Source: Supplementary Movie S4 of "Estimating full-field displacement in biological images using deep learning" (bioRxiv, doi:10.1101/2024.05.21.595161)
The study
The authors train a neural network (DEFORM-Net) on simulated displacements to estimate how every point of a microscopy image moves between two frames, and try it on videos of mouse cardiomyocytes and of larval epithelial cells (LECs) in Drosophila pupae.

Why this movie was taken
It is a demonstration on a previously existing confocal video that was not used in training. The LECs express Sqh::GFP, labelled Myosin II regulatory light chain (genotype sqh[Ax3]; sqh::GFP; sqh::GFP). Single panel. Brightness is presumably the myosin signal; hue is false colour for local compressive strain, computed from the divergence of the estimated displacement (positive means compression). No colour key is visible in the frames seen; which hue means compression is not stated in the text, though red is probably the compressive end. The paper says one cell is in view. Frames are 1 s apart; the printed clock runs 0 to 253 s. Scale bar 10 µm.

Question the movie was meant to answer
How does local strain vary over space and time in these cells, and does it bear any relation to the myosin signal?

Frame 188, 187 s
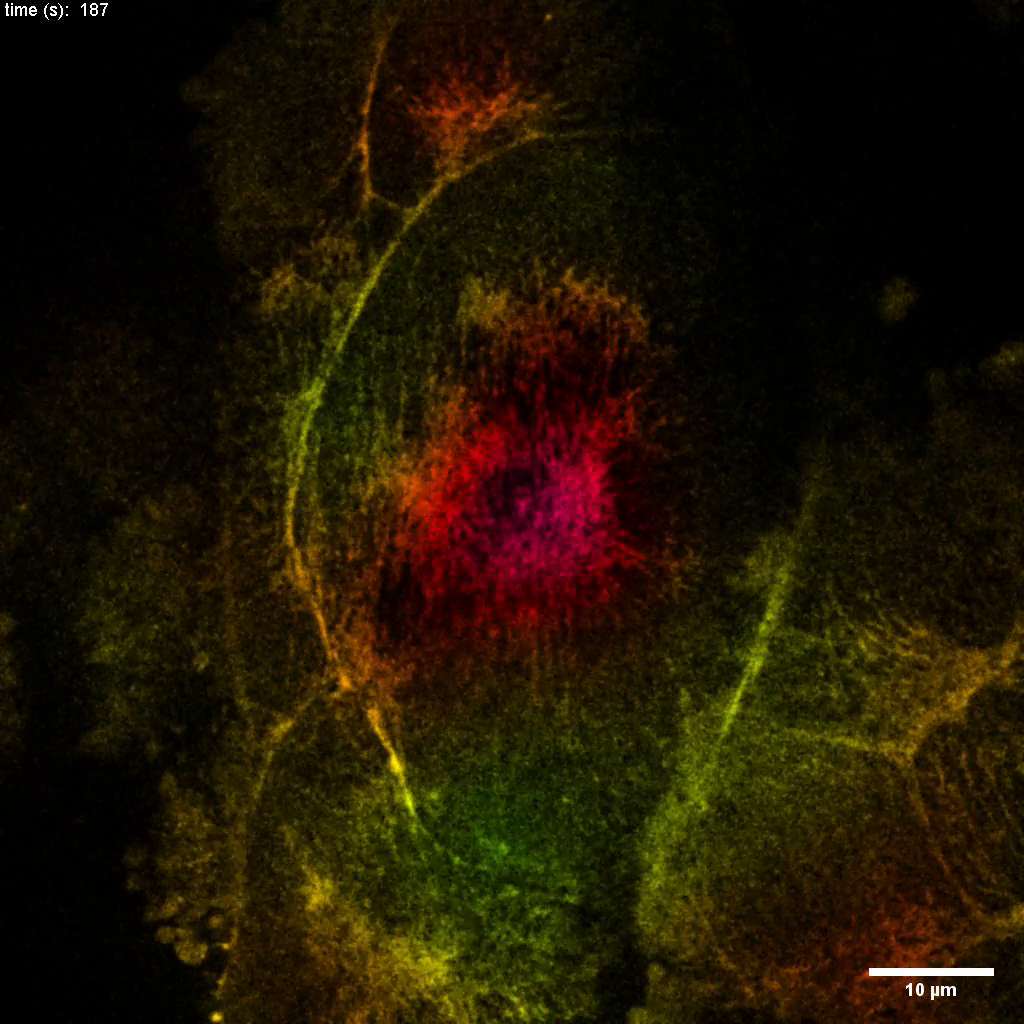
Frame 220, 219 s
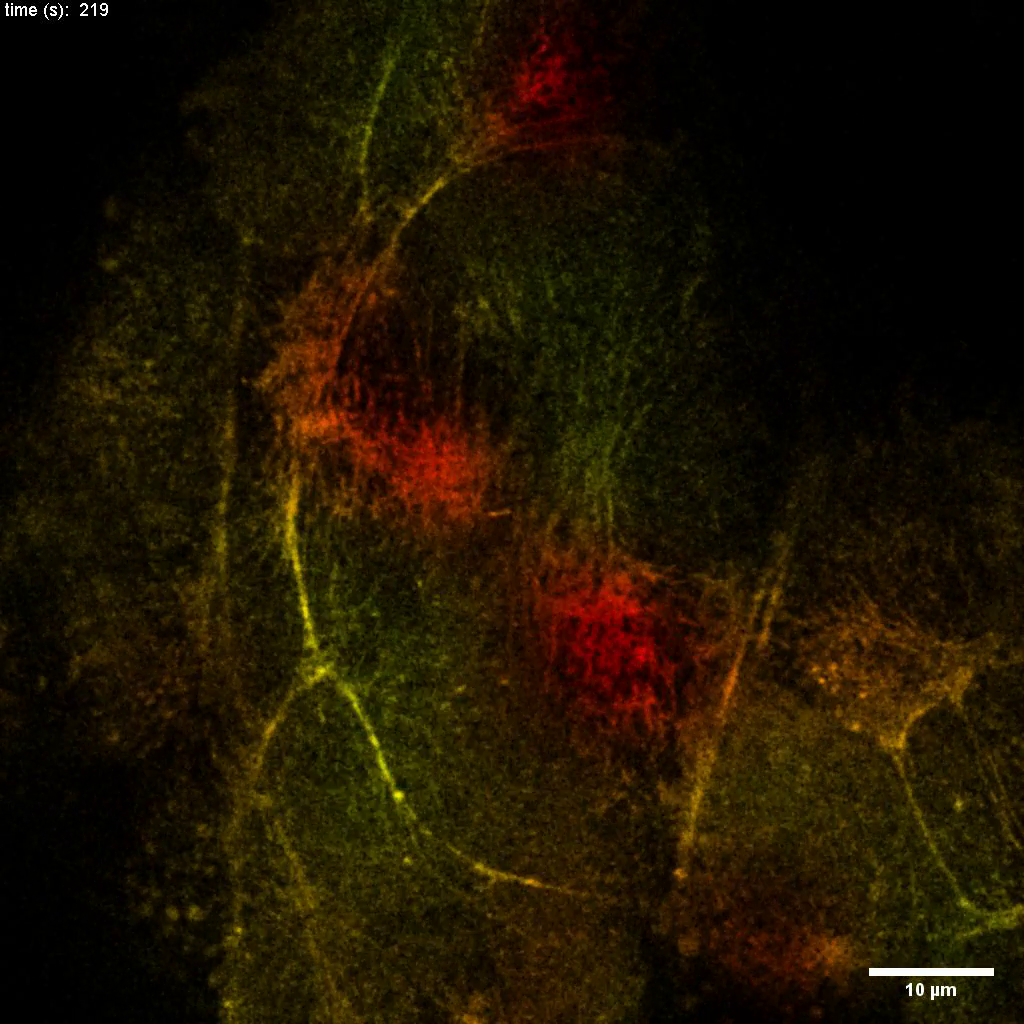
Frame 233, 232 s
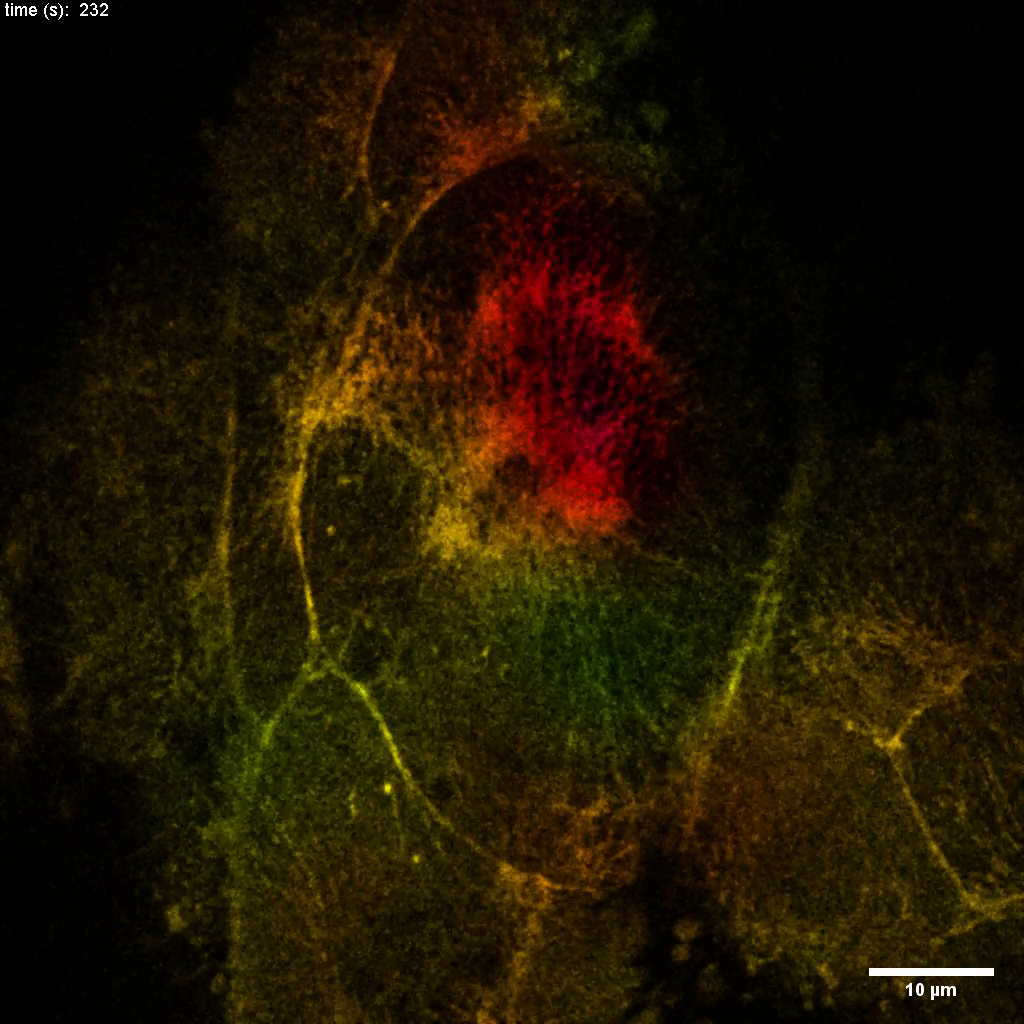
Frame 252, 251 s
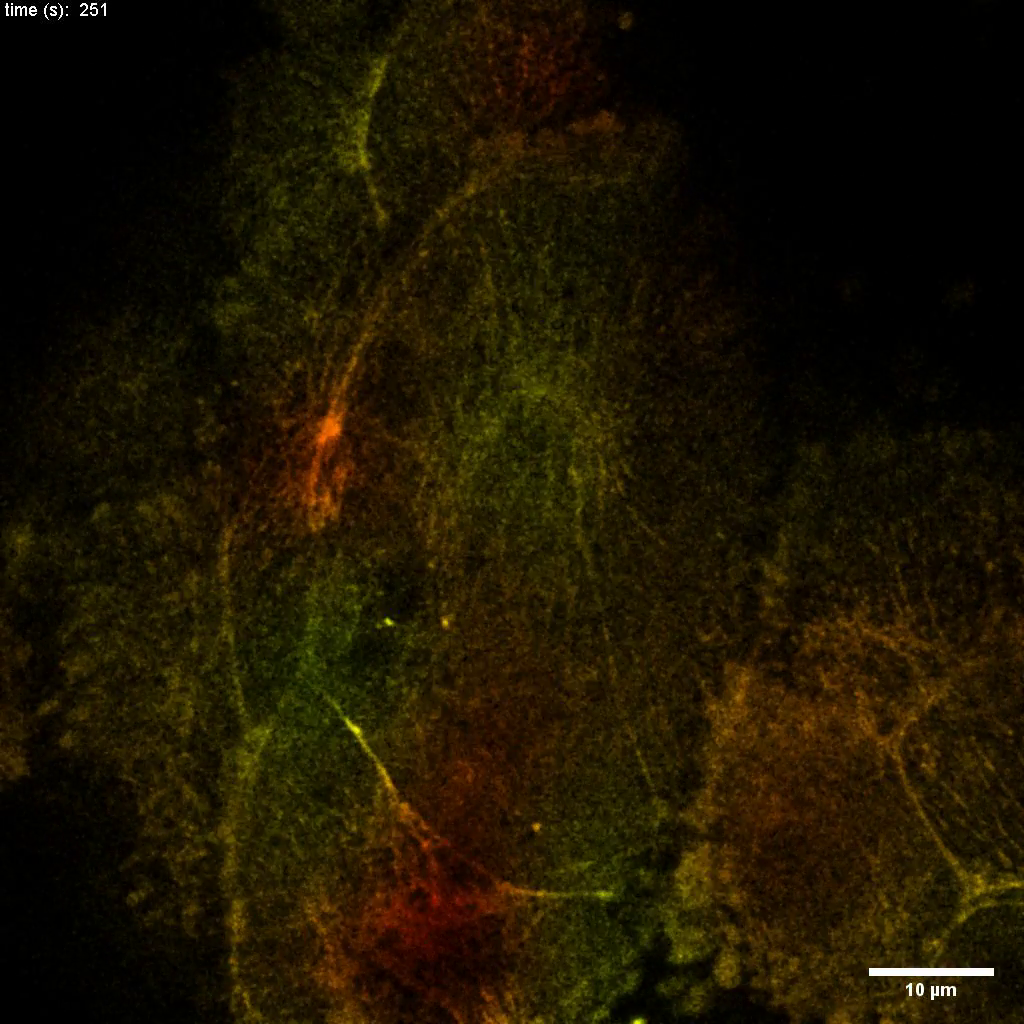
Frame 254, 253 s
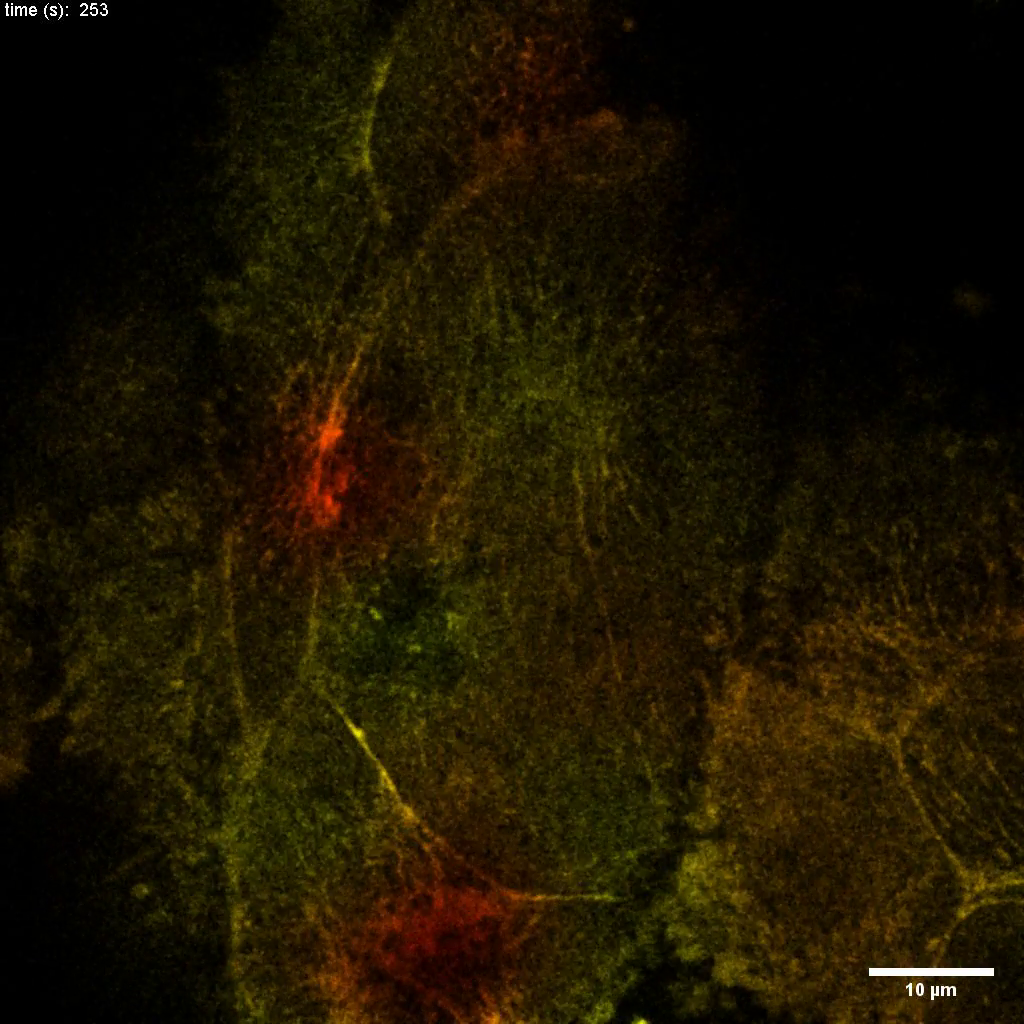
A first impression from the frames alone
A myosin-poor pocket ringed by bright puncta opens beside a vertex as the adjacent cable fades. Seen: from about frames 226-233 a small dark area lies inside the vertex, with faint curved strands round it. By 239-254 it is more distinct, a few µm across, with bright dots or short rods at its rim, and its surroundings read as probable stretch. The side-border cable next to it loses most of its Sqh::GFP over the same period. The notes describe the cable loss but not the pocket. Inference: it could be a stretched or torn cortical hole, a vacuole or organelle pushed against the cortex, an endocytic site, or a hemocyte contact. Local loss of cortical attachment could explain both the dark pocket and the cable loss. A local dip out of the focal plane is the main mundane alternative.

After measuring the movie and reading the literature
Dark pocket beside a fading fly-cell border
In one fly skin cell a small myosin-poor patch comes and goes beside a cell corner; the nearby border fades strongly only once, about 15 seconds after the patch is fully dark, and that fading looks at least partly like local blurring.

What cannot be tested comes first: this is one patch in one cell in one recording, with one myosin channel, unknown depth and no frames after 254. The cause is therefore open.

The patch itself is real. Just inside the lower-left corner of the central cell, signal falls to about half the cell's level by frame 226, below 99.5% of random windows in that cell, and stays there. It also appears in the grey version of the same recording. It is well above empty background, so a hole through the cell is not shown.

It is not a new opening of the final seconds. The same site is darker than its surround in four runs, the first at frames 143-154, and a second patch about 5 um away also comes and goes. The apparent enlargement at 248-250 is the two patches merging under a threshold. Bright dots are present and some move, but they form no demonstrated ring and are no more numerous late than at 225-241. Dark discs of similar contrast occur elsewhere in the cell, many of them gaps beside bright foci.

The neighbouring cable does fade, from 50 at frame 236 to 17 at 248. Strong loss occurs in one run only, 243-254, and over frames 141-254 patch and cable are uncorrelated (r=0.05). The patch was already fully dark some 14 s earlier. A shared loss of attachment is thus poorly supported, though the two overlap at the end. As the cable fades it broadens, while the lower border does not; the top border and right-neighbour junction also weaken. This fits a local tilt or depth change. Against that, the side cable loses far more than any other border, so uniform defocus is not enough and real myosin loss may contribute.

I favour GFP-excluding bodies seen beneath thin cortex, at about even odds. Thinning of stretched cortex is the main rival: the area is green, which Fig. 6c defines as stretch, and the patch widens from 5 to 12 um2. A test of whether the patch moves with the cortex was inconclusive.

The source paper's text, Figs 4-6 and supplement passages do not mention it. The F-actin movie shows no evident match by eye. The nearest paper, PMC7132776, describes pulses and junctional myosin in these cells but no such patch in the passages read. What remains is a minor, unexplained feature; any other z-planes from the original acquisition would decide it.

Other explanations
1. True thinning or fenestration of stretched cortex (about 25%). For: green strain at 238-248, area 5 to 12 um2 over 226-246. Against: fully dark at 226, before the main stretch; earlier episodes at the same site.
2. Local loss of cortical or junctional attachment causing both pocket and cable loss (about 5%). Against: strong cable loss accompanies 1 continuous late phase only, the pocket is dark in earlier runs with the cable present, r=0.05, and the pocket is at full depth about 14 s before the fast cable loss. For: they are adjacent and overlap at 243-254.
3. Hemocyte contact, endocytic or phagocytic structure (about 10%). For: moving bright dots. Against: no marker; dots also occur in the lower neighbour at 229-235.
4. Fixed cuticle shadow or overlay artefact (about 2%). Against: absent at the same pixels in most earlier frames, present in S5.
The remainder is unassigned.

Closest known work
Nearest: PMC7132776 (passages and microscopy Methods opened), the earlier study of these cells. Same: Sqh::GFP in LECs, pulsed apicomedial foci, junctional myosin. Differs: no dark pocket, hole or vacuole in the passages read; stacks every 2-150 s, shown as projections unless stated. Left as new: one recurring half-dark patch beside a vertex and one late cable fade, cause unknown.
PMC6291457 (passages opened): amnioserosa; myosin moves between medial and junctional pools and endocytosis removes junction. Differs: stretched junctions gain myosin there; no pocket in the passages read.
Searches on cortical holes, vacuole coats, hemocytes, extrusion and vertex gaps gave no matching title or opening; those papers were not opened.

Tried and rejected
Overlay artefact (same in S5), fixed shading, noise (window null). Uniform focus loss as sole cause of the fade (lower border stays sharp). Link between pocket and cable (r=0.05). Late rise of puncta (not seen). Closed dark-disc search over the whole cell: discs of equal contrast (0.3-0.44) occur through the movie, many beside bright foci, so this pocket is not unique by that measure. Local motion test: neighbouring windows disagree, inconclusive. Earlier argument that the second patch stays put while the vertex moves is weakened by this for the pocket itself. Not possible here: z-stack, membrane marker, frames after 254. Two failed scripts rerun.

